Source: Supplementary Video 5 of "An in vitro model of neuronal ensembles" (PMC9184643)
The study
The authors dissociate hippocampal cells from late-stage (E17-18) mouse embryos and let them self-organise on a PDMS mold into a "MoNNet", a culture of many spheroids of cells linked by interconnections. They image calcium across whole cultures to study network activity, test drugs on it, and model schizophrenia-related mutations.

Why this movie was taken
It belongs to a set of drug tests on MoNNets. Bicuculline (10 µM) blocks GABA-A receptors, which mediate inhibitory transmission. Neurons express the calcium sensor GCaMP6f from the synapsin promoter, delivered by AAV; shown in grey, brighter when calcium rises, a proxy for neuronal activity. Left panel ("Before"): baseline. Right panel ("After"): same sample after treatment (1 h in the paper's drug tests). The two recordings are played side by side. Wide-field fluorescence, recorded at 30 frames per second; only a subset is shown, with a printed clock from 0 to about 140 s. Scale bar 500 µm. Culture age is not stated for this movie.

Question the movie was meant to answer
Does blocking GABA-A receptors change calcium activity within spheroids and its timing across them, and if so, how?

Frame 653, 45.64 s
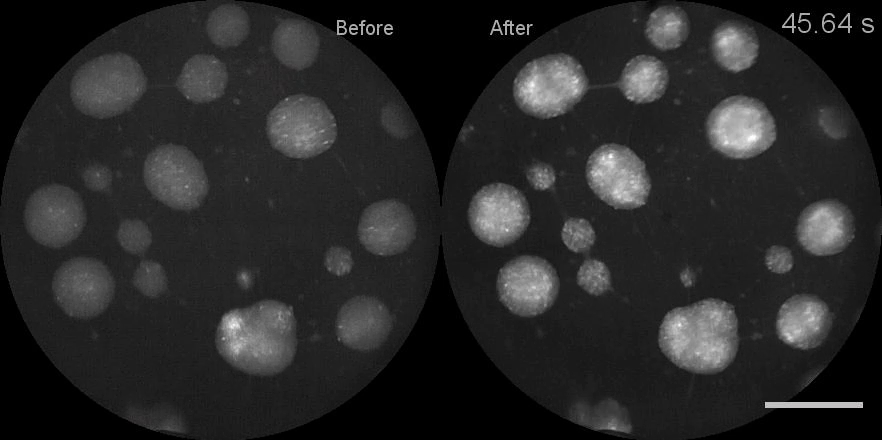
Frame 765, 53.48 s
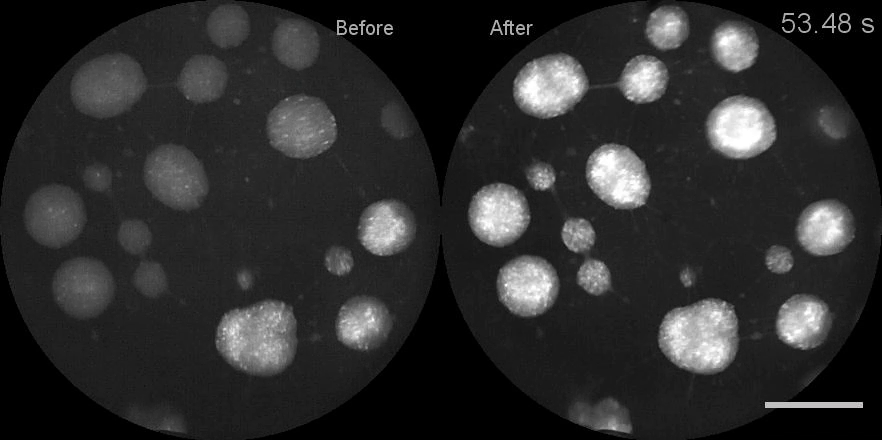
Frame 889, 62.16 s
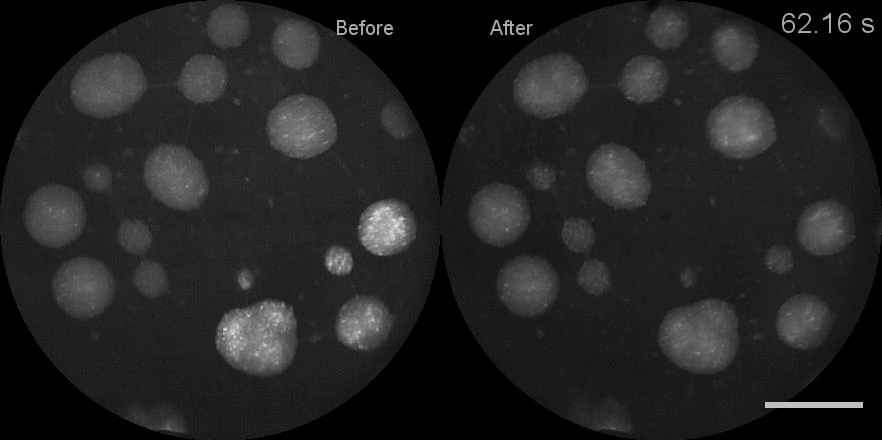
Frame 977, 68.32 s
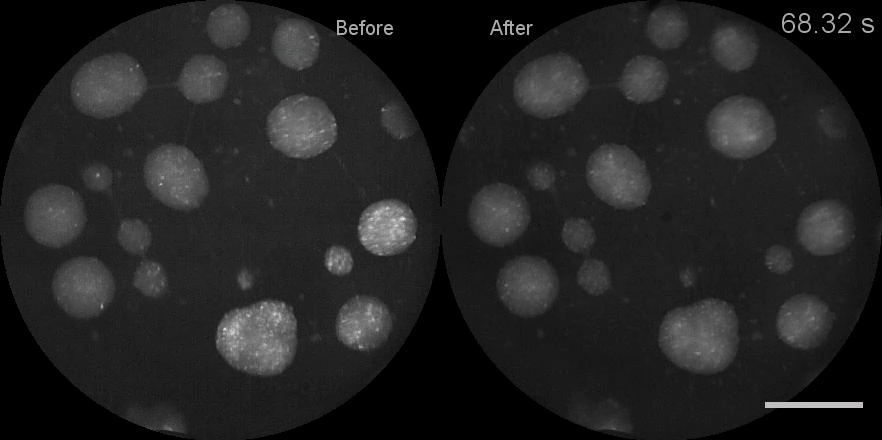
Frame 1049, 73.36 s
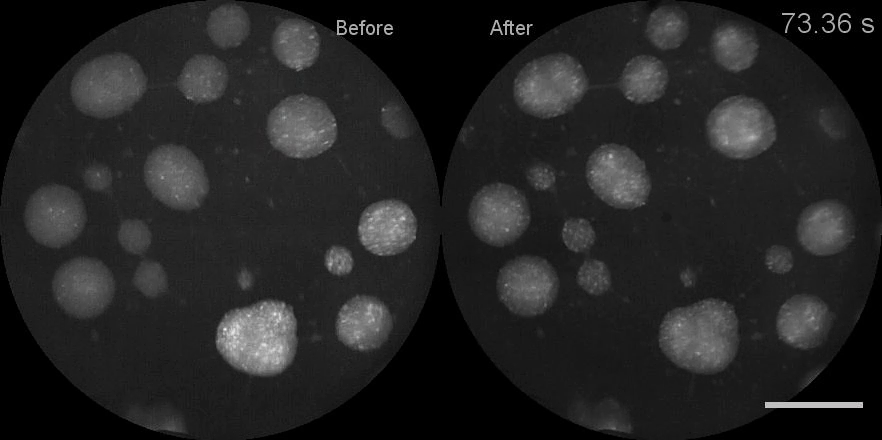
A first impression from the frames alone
Baseline active state travels around the network over about a minute and may recur every ~2 min. Seen: sustained activity starts in the bottom spheroid (~44.8 s), then appears in the lower-right and right-hand ones (~51 s), smaller upper-right (~73 s), top and smaller tract partner (76-83 s), central (~91 s) and upper-left/left-hand pair (~99 s). The chain is bright at 108-118 s, and the lower-right spheroid is already dim by then. Each spheroid stays active for tens of seconds. The pattern at 0-28 s (left, chain, central and upper-right active, lower right quiet) resembles the late phase at 115-124 s, and the large upper-right spheroid is among the last active both times. From the scale bar, the rough perimeter path is a few mm in ~55 s, so tens of micrometres per second. Inference: axonal conduction and the 0.3-0.7 s spread under bicuculline are far faster, so the baseline sequence may follow a slow variable such as potassium, glial signalling, a neuromodulator or slowly building facilitation. The central and lower-left spheroids do not fit a clean ring, and only one full episode is seen.

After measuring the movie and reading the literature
Linked brain-cell clusters switch on in stepwise order
In one untreated culture of linked mouse hippocampal cell clusters, long-lasting activity spread around the dish over about a minute, with 11 of 16 clusters switching on or surging in sudden jumps, some of them at the same moment, rather than as one smooth slow wave.

Before drug, most spheroids in this culture are quiet from about 35 to 44 s. A sustained active state then starts in the bottom spheroid and reaches the lower right and right, the top, the centre and lower left, and finally the left side and chain. Sixteen traces confirm the reader's sequence: half-peak onsets run from 45.6 to 100.5 s, and neighbours start at similar times (Mantel rho 0.54, p 0.0002). Drift, repeated frames and scattered light do not explain it. This is one episode in one culture.

It does not look like a smooth slow wave. Eleven of 16 spheroids jump sharply; five do not. Seven fall into three groups that step within a frame, including pairs about 500 and 720 µm apart. The test this needs is only partly kind: four coincidences beat random shifts (p 0.015) but not jitter of 5 s (p 0.15), so exact co-ignition is unproven in this movie. It is clear in Video 2 Phase I and in two mutant cultures, absent from Video 6, and at chance in isolated spheroids. My inference is that fast connections choose the moment and slower local readiness chooses which spheroid can respond. That keeps part of the reader's slow-variable idea. Nothing here measured potassium, glia, inhibition or wiring.

With GABA-A receptors blocked, the dish fires together every 6-8 s, mostly within about half a second, in an order unrelated to baseline (rho 0.16, p 0.56). Fast routes exist; whether inhibition normally restrains them is untested.

Recurrence is only suggestive. The opening pattern resembles that at 112 s (r 0.76), but switch-off order is not preserved (p 0.24). In one control recording 12 spheroids repeat their order after 69 +/- 10 s (rho 0.93, against 0.67 expected from shuffled intervals, p 0.011). In Phase I 22 repeat weakly (rho 0.42). The order was not preserved between the control culture's two recordings, and independent oscillators remain a serious rival.

The paper's Phase I rasters show staggered blocks at baseline, but passages read do not analyse order or jumps; the supplementary rasters could not be opened. Nearest is PMC4841573, where linked clusters gate propagation and lose this under bicuculline, within a quarter of a second. What is left as new is the time scale: long states recruited over nearly a minute. Recordings of 20-30 min, phase-randomised tests and tract cutting would decide.

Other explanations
1. Independent slow oscillators with similar periods, about 0.25. For: main-movie coincidences do not beat jitter; shuffling the measured intervals alone gives a two-cycle rho of 0.67 on average in Video 6 'After'. Against: observed rho is 0.93 (p 0.011 vs that shuffle), spatial order here and in Video 2 Phase I (Mantel 0.36 and 0.30), and excess coincidence in three other panels.
2. Diffusing or glial variable (potassium, neuromodulator, astrocytes) as the travelling front, about 0.12. For: 34 µm/s average, ramps, 5 of 16 spheroids without a jump. Against: same-frame pairs 500 and 720 µm apart; but these two pairs could be coincidence. Such a variable setting local readiness is compatible with the best explanation and was not measured; the sensor is neuronal only.
3. Re-entrant loop round the dish, about 0.05. For: angular order. Against: nearly all quiet at 35-44 s, centre and lower-left off the ring, weak spatial order in Video 6 'After' (p 0.06 and 0.20).
4. Imaging artefact, under 0.02.

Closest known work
Nearest: PMC4841573 (opened), connected clusters of rat cortical neurons: conditional propagation, local and global events, long delays, and collapse to network-wide synchrony with bicuculline. Left as new: sustained states recruited over 55 s, against delays of tens to about 250 ms.
PMC4154651 (opened): clustered cultures ignite in groups, some simultaneous within resolution; sequences last a few hundred ms.
PMC5802926 (opened): hippocampal superbursts of tens of seconds, and a cited report of ultra-slow cycles with conserved motifs in culture; propagation order is within 50-100 ms bursts.
PMC10534818 (opened): 3D cluster networks with bursts under 1 s.
PMC5784157 (abstract only): slow moving source with fast spikes in epileptic hippocampus, intact tissue.
Searches 25-28, 32-34, 38 and 39 gave no report of tens-of-seconds states recruited spheroid by spheroid; they cover openly licensed titles and abstracts only.

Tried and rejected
Smooth wave at tens of µm/s: not supported as a description (jumps in 11 of 16), but not fully excluded as a cause.
Same-frame coincidence in the main movie beyond slow clustering: not shown (p 0.15); nor in Video 6.
Same order in baseline and bicuculline: rho 0.16, p 0.56; limited by 0.28 s sampling.
Stable order between Video 6 recordings: lag correlation -0.20, p 0.97; cyclic agreement 0.31-0.38, p 0.13-0.27.
Preserved switch-off order in the main movie: rho 0.22, p 0.24.
Spatial onset order in Video 6: Mantel 0.53 (p 0.04) and 0.18 (p 0.29) before, 0.24 (p 0.06) and 0.12 (p 0.20) after.
Distance dependence of slow correlation: present in Video 2 and 8 panels with and without travelling states, so not specific.
Splicing, repeats, scatter, drift: not responsible. Automatic outlines in other movies include a few labels or scale bars; most fail the amplitude filter.

